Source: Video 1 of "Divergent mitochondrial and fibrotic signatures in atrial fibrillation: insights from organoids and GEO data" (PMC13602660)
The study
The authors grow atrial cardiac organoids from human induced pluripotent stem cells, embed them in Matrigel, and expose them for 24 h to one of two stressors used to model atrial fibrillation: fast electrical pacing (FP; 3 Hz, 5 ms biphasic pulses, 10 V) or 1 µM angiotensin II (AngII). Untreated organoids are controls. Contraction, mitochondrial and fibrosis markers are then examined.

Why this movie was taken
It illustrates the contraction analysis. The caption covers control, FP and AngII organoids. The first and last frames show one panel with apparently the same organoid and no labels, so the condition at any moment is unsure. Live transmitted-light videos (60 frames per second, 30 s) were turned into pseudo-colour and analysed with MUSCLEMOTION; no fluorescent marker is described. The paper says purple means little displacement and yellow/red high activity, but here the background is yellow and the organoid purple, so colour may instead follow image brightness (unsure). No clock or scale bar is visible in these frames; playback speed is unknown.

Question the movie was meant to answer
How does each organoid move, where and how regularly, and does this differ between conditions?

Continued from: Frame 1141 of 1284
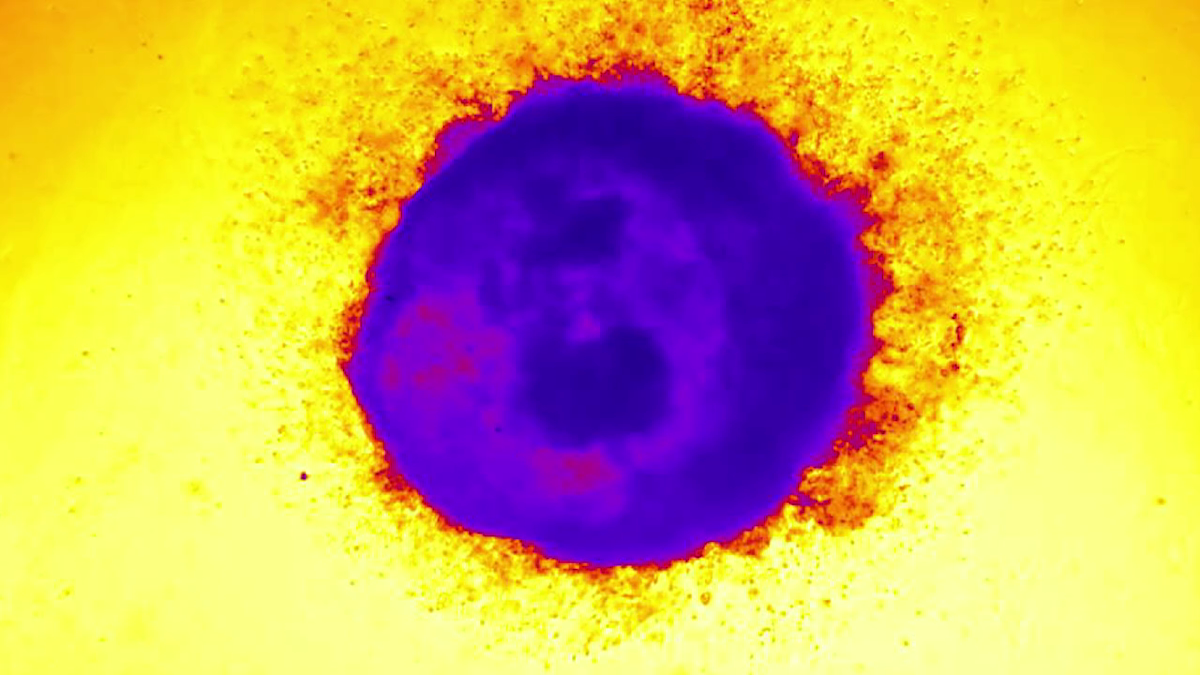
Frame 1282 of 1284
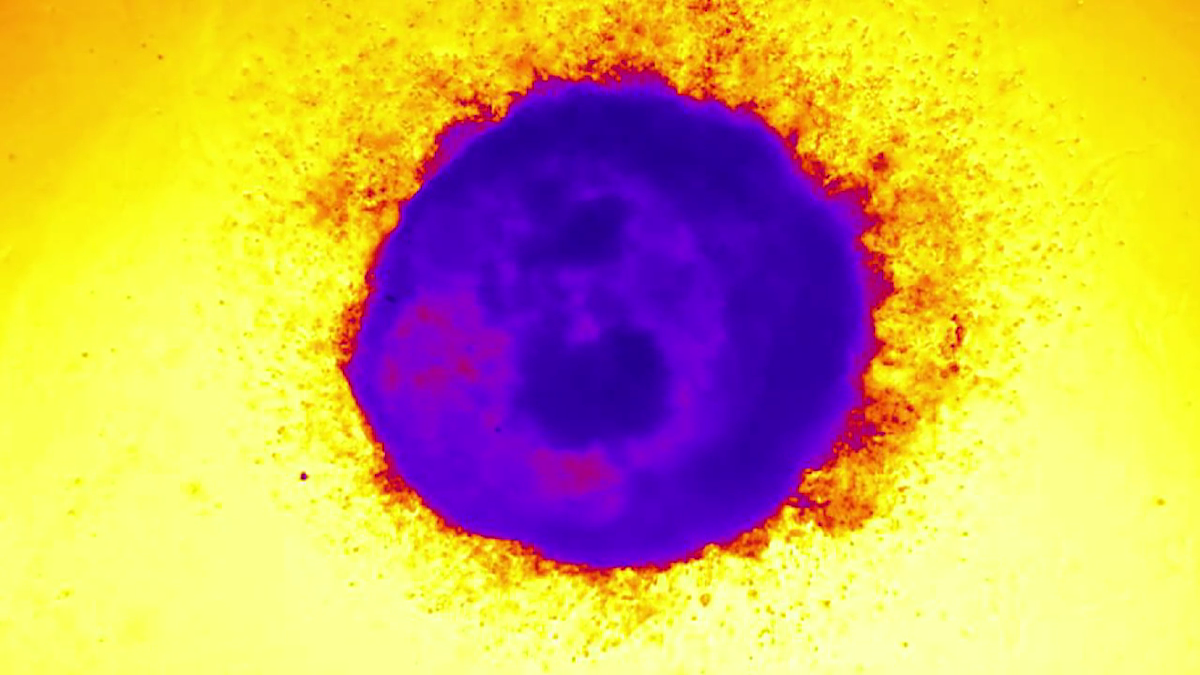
The organoid is still beating as the movie ends. The thick-fringed flank twitches near frames 1186, 1230 and 1273, and the margin nearest the upper dense mass near 1150, 1195 and 1249, once more slipping later after the main beat. Frame 1282 falls shortly after the last main peak, so the tissue is probably relaxing. In the final 20 or so frames the whole field, including the surrounding gel, shifts by about as much as a twitch, so positions here cannot be read as shortening or relaxation alone.

The main beat has kept its interval close to 44 frames from start to end, with no sign that it is fading, so over these seconds the cardiomyocytes sustain calcium cycling and ATP supply without visible fatigue. The mean rate is about 82 per minute if playback matches recording; the second region's is about 76. The movie shows one unlabelled organoid throughout, so it cannot tell whether fast pacing or angiotensin II lies behind the small, divided motion.

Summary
This atrial organoid is built from cardiomyocytes, probably with stromal cells. It beats steadily throughout, though its strokes are too small to notice easily. The thick-fringed flank, opposite the looser patches, twitches about 30 times, once every 43.6 frames (intervals 42–46), or about 82 per minute if playback matches the 60 frames per second recording. Each twitch draws that flank in by about 0.25% of the diameter and relaxes within roughly 20 frames. The looser flank then swings slightly outward, and the tissue around the upper dense mass darkens about nine frames after the peak.

A second, weaker twitch of the margin nearest the upper dense mass, about 0.1% of the diameter, repeats every 47.6 frames, or about 76 per minute. The two rhythms nearly coincide around frames 54, 527 and 1009 and slip apart after each meeting, so the faster region does not capture the slower one. Probably two muscle regions have their own pacemaking cells and too little electrical coupling to lock. There is no sign of contracture. Any slow change of resting area is below 1% and cannot be separated from a gradual brightening of the whole field.

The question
For this organoid the movie answers it well: motion is small, uneven and divided. Inward motion is strongest along one flank, other margins follow late or move the opposite way, and each of two regions is regular on its own. The rate is well below 3 Hz, and the pattern does not resemble fibrillation. The rates depend on the unconfirmed playback speed; the frame counts do not.

The comparison is not answered here, because only one unlabelled organoid appears. Two companion movies of the paper show other organoids, also unlabelled. One moves about twice as far (up to 0.5% of its diameter), with regular rhythms every 35 and 26.5 frames. The other has sparse, unevenly spaced twitches. So the organoids do differ in amplitude and regularity, but the movies alone do not tie those differences to a treatment, and separate rhythms are not peculiar to this one. The published caption describes coordinated control beating, fragmented motion after fast pacing and irregular, restricted motion after angiotensin II; it does not say which file is which.

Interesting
First, two beats slide through each other in one organoid. I am confident of the two rhythms, because the still gel shows neither, but only moderately sure that separate pacemakers cause them. Lost gap junctions, fibrous tissue or an anatomical fold could isolate the regions. Map calcium or voltage in both regions, stain connexins and collagen along the border, and pace one side to see whether the other follows.

Second, the inner tissue darkens, and the looser flank bulges, later than the contracting flank shortens. This could be a slowly spreading contraction or passive thickening and recoil. I am confident of the delay, unsure of its cause. Calcium imaging through optical sections would show whether a wave arrives, and blebbistatin should abolish the motion while sparing the electrical wave.

Third, the granular fringe moves with the contracting edge, and its movement fades into the noise within roughly a fifth of a diameter outward. It is therefore mechanically linked to the tissue, and could be stromal outgrowth, matrix or debris held in gel. I am confident of the link, not of its identity. Vimentin, collagen and viability staining would identify it, and softening or removing it would test whether it damps the beat.

